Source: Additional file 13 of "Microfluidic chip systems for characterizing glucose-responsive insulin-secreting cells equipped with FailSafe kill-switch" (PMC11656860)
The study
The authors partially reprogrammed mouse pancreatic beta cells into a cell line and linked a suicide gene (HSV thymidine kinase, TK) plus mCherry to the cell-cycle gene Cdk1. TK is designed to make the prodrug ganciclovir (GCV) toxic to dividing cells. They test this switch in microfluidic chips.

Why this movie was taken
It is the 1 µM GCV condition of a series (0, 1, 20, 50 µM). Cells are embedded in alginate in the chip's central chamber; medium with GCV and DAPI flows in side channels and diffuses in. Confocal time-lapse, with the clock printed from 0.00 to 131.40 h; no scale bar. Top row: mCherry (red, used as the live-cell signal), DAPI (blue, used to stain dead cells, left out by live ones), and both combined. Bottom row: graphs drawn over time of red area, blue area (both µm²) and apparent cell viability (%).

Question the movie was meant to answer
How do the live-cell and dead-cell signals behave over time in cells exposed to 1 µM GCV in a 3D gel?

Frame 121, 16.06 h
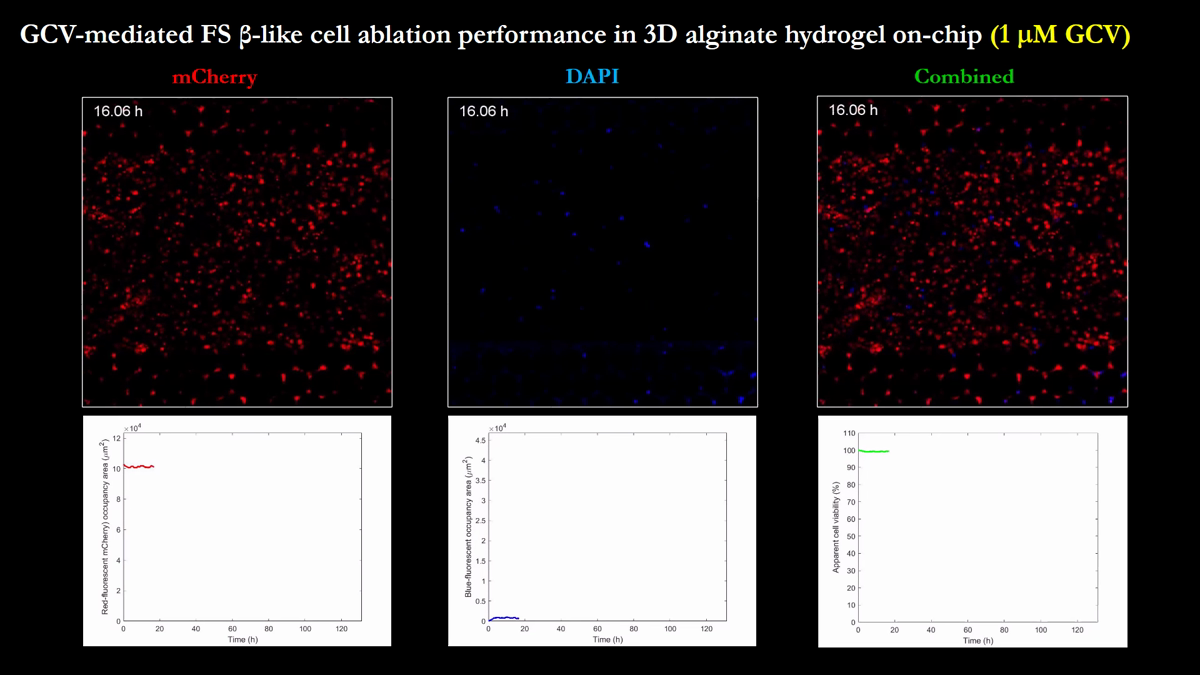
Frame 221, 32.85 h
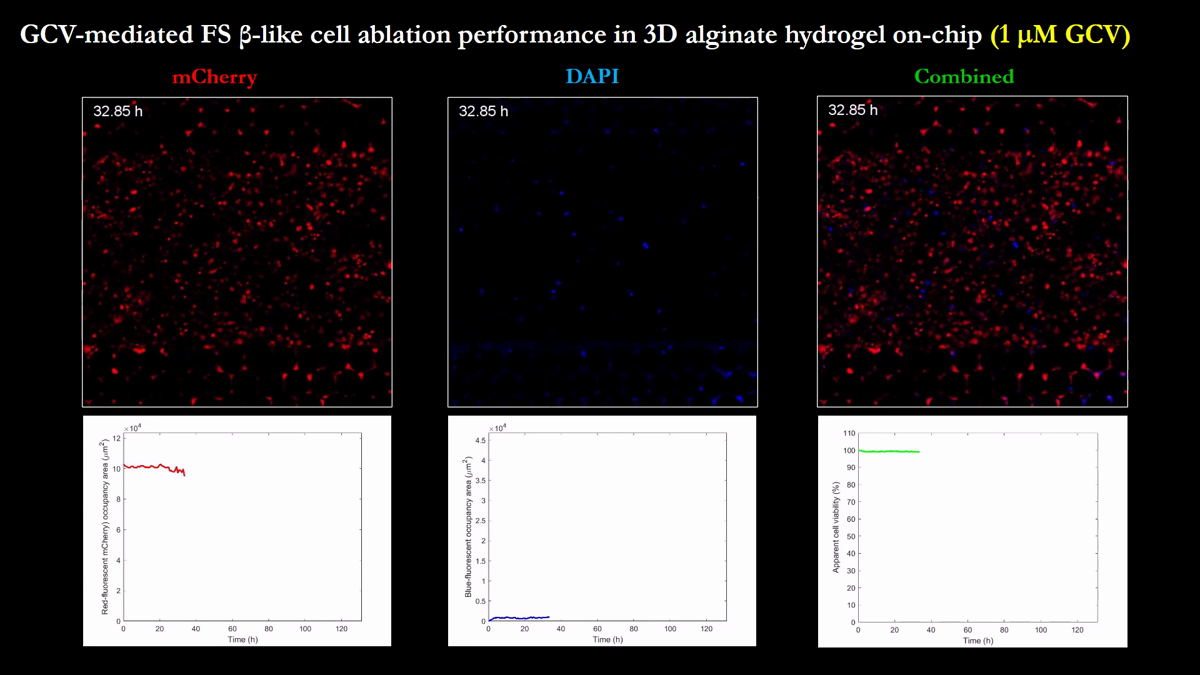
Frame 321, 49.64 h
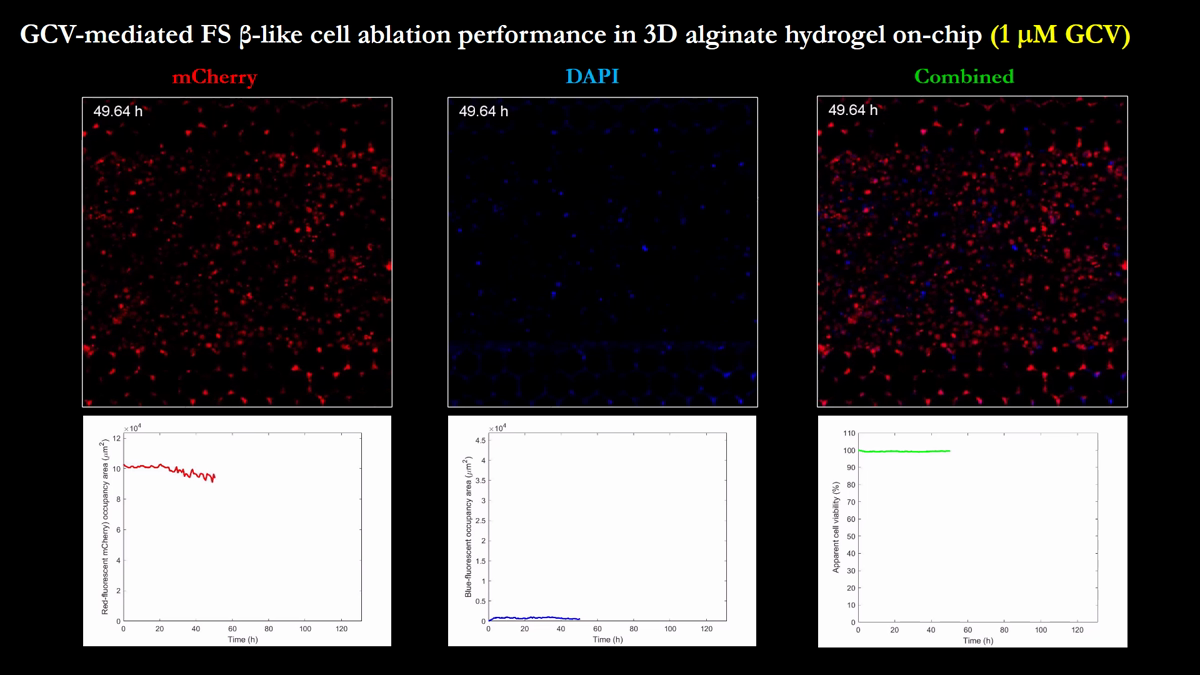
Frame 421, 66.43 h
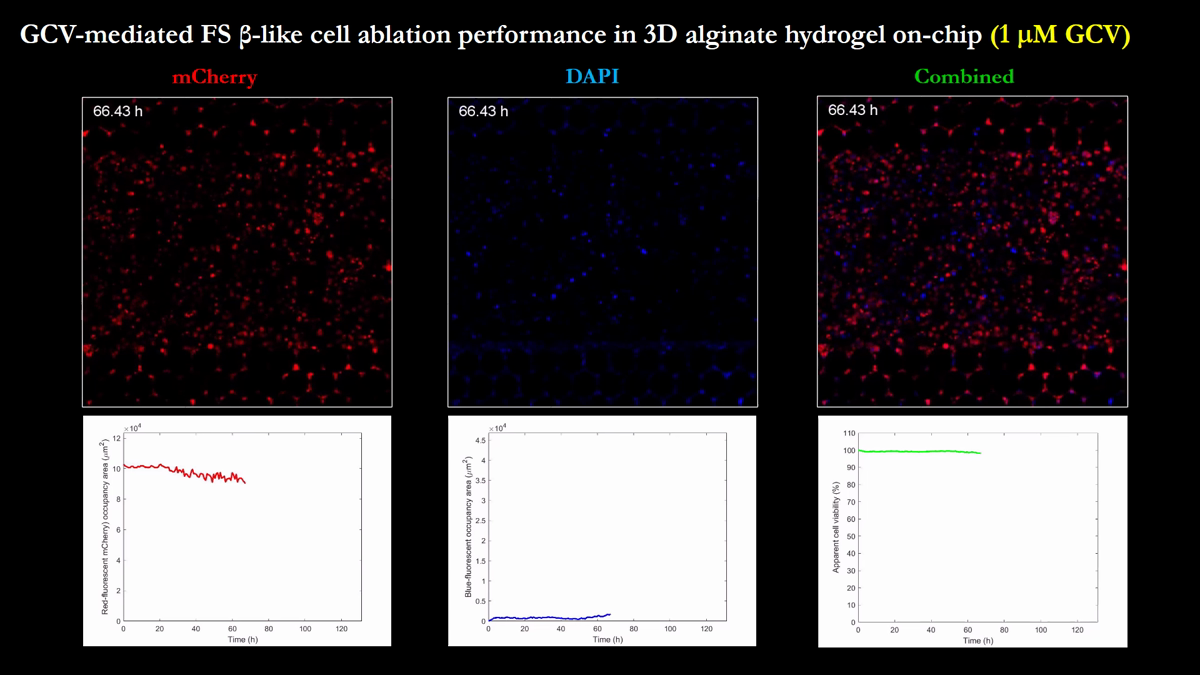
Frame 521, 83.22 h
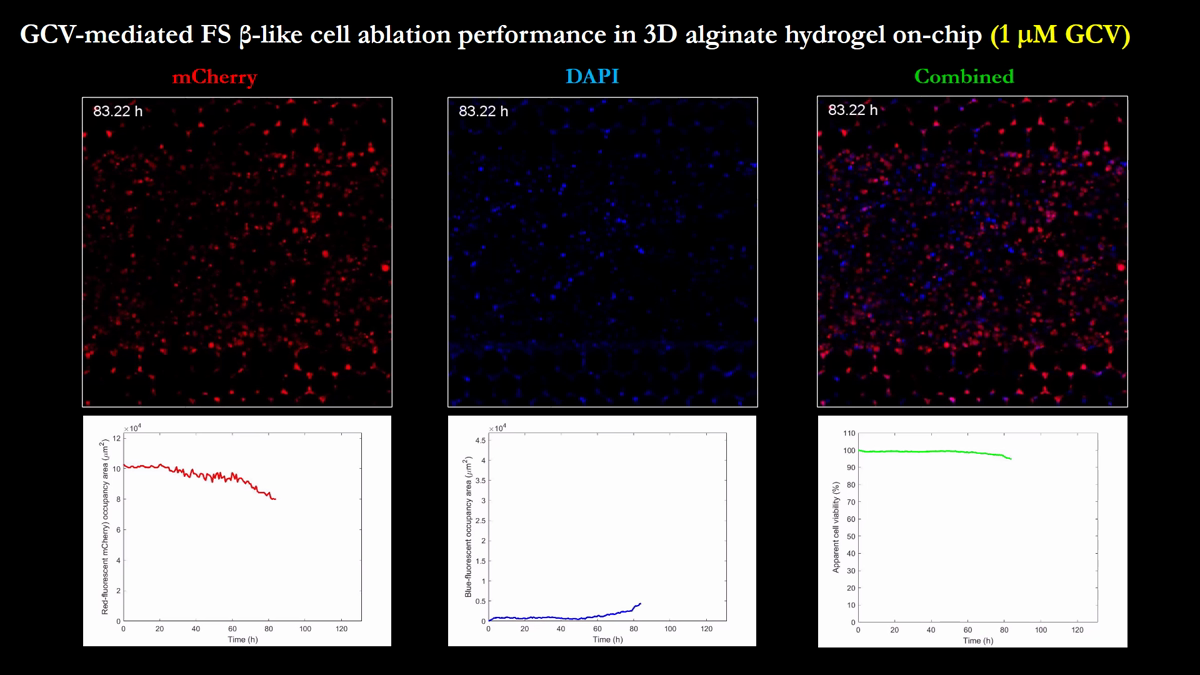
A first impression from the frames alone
Neighbouring cells appear to become DAPI-positive one after another along a line. Seen in frames: one or two stained nuclei here by about 14-25 h are joined by a third at about 52-55 h and by more at 60-74 h, making a diagonal chain that seems to lengthen mostly from one end. Established: phosphorylated GCV can pass between coupled cells through gap junctions (bystander killing), and beta cells normally couple through connexin 36. Inference: in an otherwise scattered pattern, ordered death along one chain could mean local transfer of toxic nucleotide, damage from a leaking neighbour, or sister cells of one clone dying at related times. If general, it would help explain why the DAPI rise accelerates. A chance alignment of random deaths is the main alternative, as this is one chain picked by eye.

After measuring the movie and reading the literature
Death chain is real but fits chance
In a gel of drug-treated cells, five dying cells do light up one after another along a bent diagonal, but shuffling the death times gives a chain at least as long in about a quarter to a half of trials, so chance alignment is the likeliest reading.

What cannot be tested comes first: the movie has no gap-junction blocker, no kinase-free cells, no lineage label and no depth, so no mechanism for the chain can be shown. What can be tested is whether deaths are ordered among neighbours at all.

Ganciclovir kills cells carrying the viral kinase, and its toxic form can pass between touching cells through gap junctions. In the 1 µM chip a diagonal string of DAPI-positive nuclei does form. Five of six appear in order: one present at the start, then 4.8, 23.8, 50.0 and 63.7 h; the dim sixth, at 51.0 h, breaks the order. At two of the six sites a red cell clearly loses mCherry as DAPI appears, so these died in place; two others flicker.

My first line searches missed this chain, so I corrected them. The repaired search finds the five-cell chain. Shuffling death times among the same positions gives a run at least as long in 24-27% of trials for 80 deaths up to 66 h, and 50-62% for 118 deaths up to 76 h. Straighter five-cell chains are rarer in shuffles (3-7%), but this chain bends by 61 degrees and does not qualify.

Neighbours as a group show no contagion at 1 µM: 14 close pairs within 8 h against 17.9 expected among 109 deaths, with onset gaps longer than shuffled, 24.3 against 20.5 h. New deaths were no nearer earlier deaths than live cells were, in 96 tests. At 20 µM, 39 pairs against 46.6 expected among 194 deaths. A better drift model agreed. One of many 1 µM variants leaned the other way: 7 pairs against 3.8, p 0.08.

The 50 µM chip goes partly against me: 45 pairs against 31.5 at 10-20 px within 4 h, p 0.008. It is absent among the closest pairs, depends on the window, and comes from a creeping, shearing gel. Regional difference or tracking error is my inference, not shown. The untreated chip has only 20 tracks.

Power is limited: following in 20% of deaths is detected 75% of the time, in 10% only 15%. Rare local effects stay open.

The paper reports averaged viability; Fig. 3 and Additional files 4, 5, 7 and 11 show no order of deaths. Bystander killing is well known. Nothing new is established: the chain is real, and chance alignment is the likeliest reading, about 82%. Why the DAPI signal accelerates was not tested.

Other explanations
All untested mechanistically.
1) Gap-junction transfer of toxic nucleotide (about 4%). For: known for HSV-TK/GCV in touching cells. Against: closest pairs (4.5-10 px, 4 h) show no excess at 1 µM (4 vs 4.5), 20 µM (13 vs 11.6) or 50 µM (11 vs 14.9); in-plane steps are about 25-41 µm. Every cell line member carries the TK construct, so transfer would be between toxin-making cells.
2) Damage from a dying neighbour, or long thin cell bridges (about 5%). For: could span gaps; 50 µM excess at 10-30 px. Against: none at 10-20 px at 1 µM (29 vs 30.7) or 20 µM (72 vs 79.2) within 8 h.
3) Sister cells with related death times (about 5%). Against: near neighbours' onset gaps are longer than shuffled at 1 µM. No lineage data.
4) Focus, drift or tracking artefact making part of the order (about 4%). For: A/B flicker, F dim. Against: clean red-to-blue switch at C and E.
50 µM: 10-20 px within 4 h, onsets to 70 h, 45 vs 31.5 expected, p 0.008, local null p 0.02; onsets to 50 h 28 vs 17.7, p 0.007; to 85 h local p 0.11. Straight-chain search longest 7, p 0.055; with 75 degrees p 0.26. Gel there creeps up to 0.7 px/h and shears. Regional difference or residual tracking error is my preferred reading, but unproven.

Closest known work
Nearest opened: PMC6255103 (passages), review: HSV-TK/GCV bystander killing depends on cell contact and gap junctions. Same enzyme and drug; differs in mixed TK+/TK- cultures, and no neighbour effect is shown here.
PMC5142513 (passages): nanotubes proposed to carry TK-activated GCV over distance; virus-infected mesothelioma cells and a filter assay.
Not opened, search text only: PMC11947162 and PMC11639682, ferroptosis spreading by contact or as waves (about 5.5 µm/min, far faster than this chain); PMC4578671, a statistical method for spatial effects in time-lapse.
What is left as new: nothing established; only a null test in two dose chips.

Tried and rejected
My first chain searches returned 4 and failed to recover the visible five-cell chain, because of a tight turn limit and a poor sideways drift estimate; they are replaced by a check, which recovers A-B-C-D-E. Whole-image registration smeared 50 µM nuclei, replaced by tracking. The first 50 µM excess (54 vs 32, p<0.001) shrank after fragment merging (22 vs 13.2, p 0.013 at 10-15 px; 29 vs 19.4, p 0.015 at 15-20 px, within 4 h) and drift modelling (p 0.008). One 1 µM variant with 8 px merging gave 7 pairs vs 3.8, p 0.08 (4.5-14 px, 4 h); not seen in other windows. Brighter-spot threshold gave the same null at 1 and 20 µM. Implanted following was detected at 20% and 40% but not 10% (power). Windows were not corrected for multiple testing.

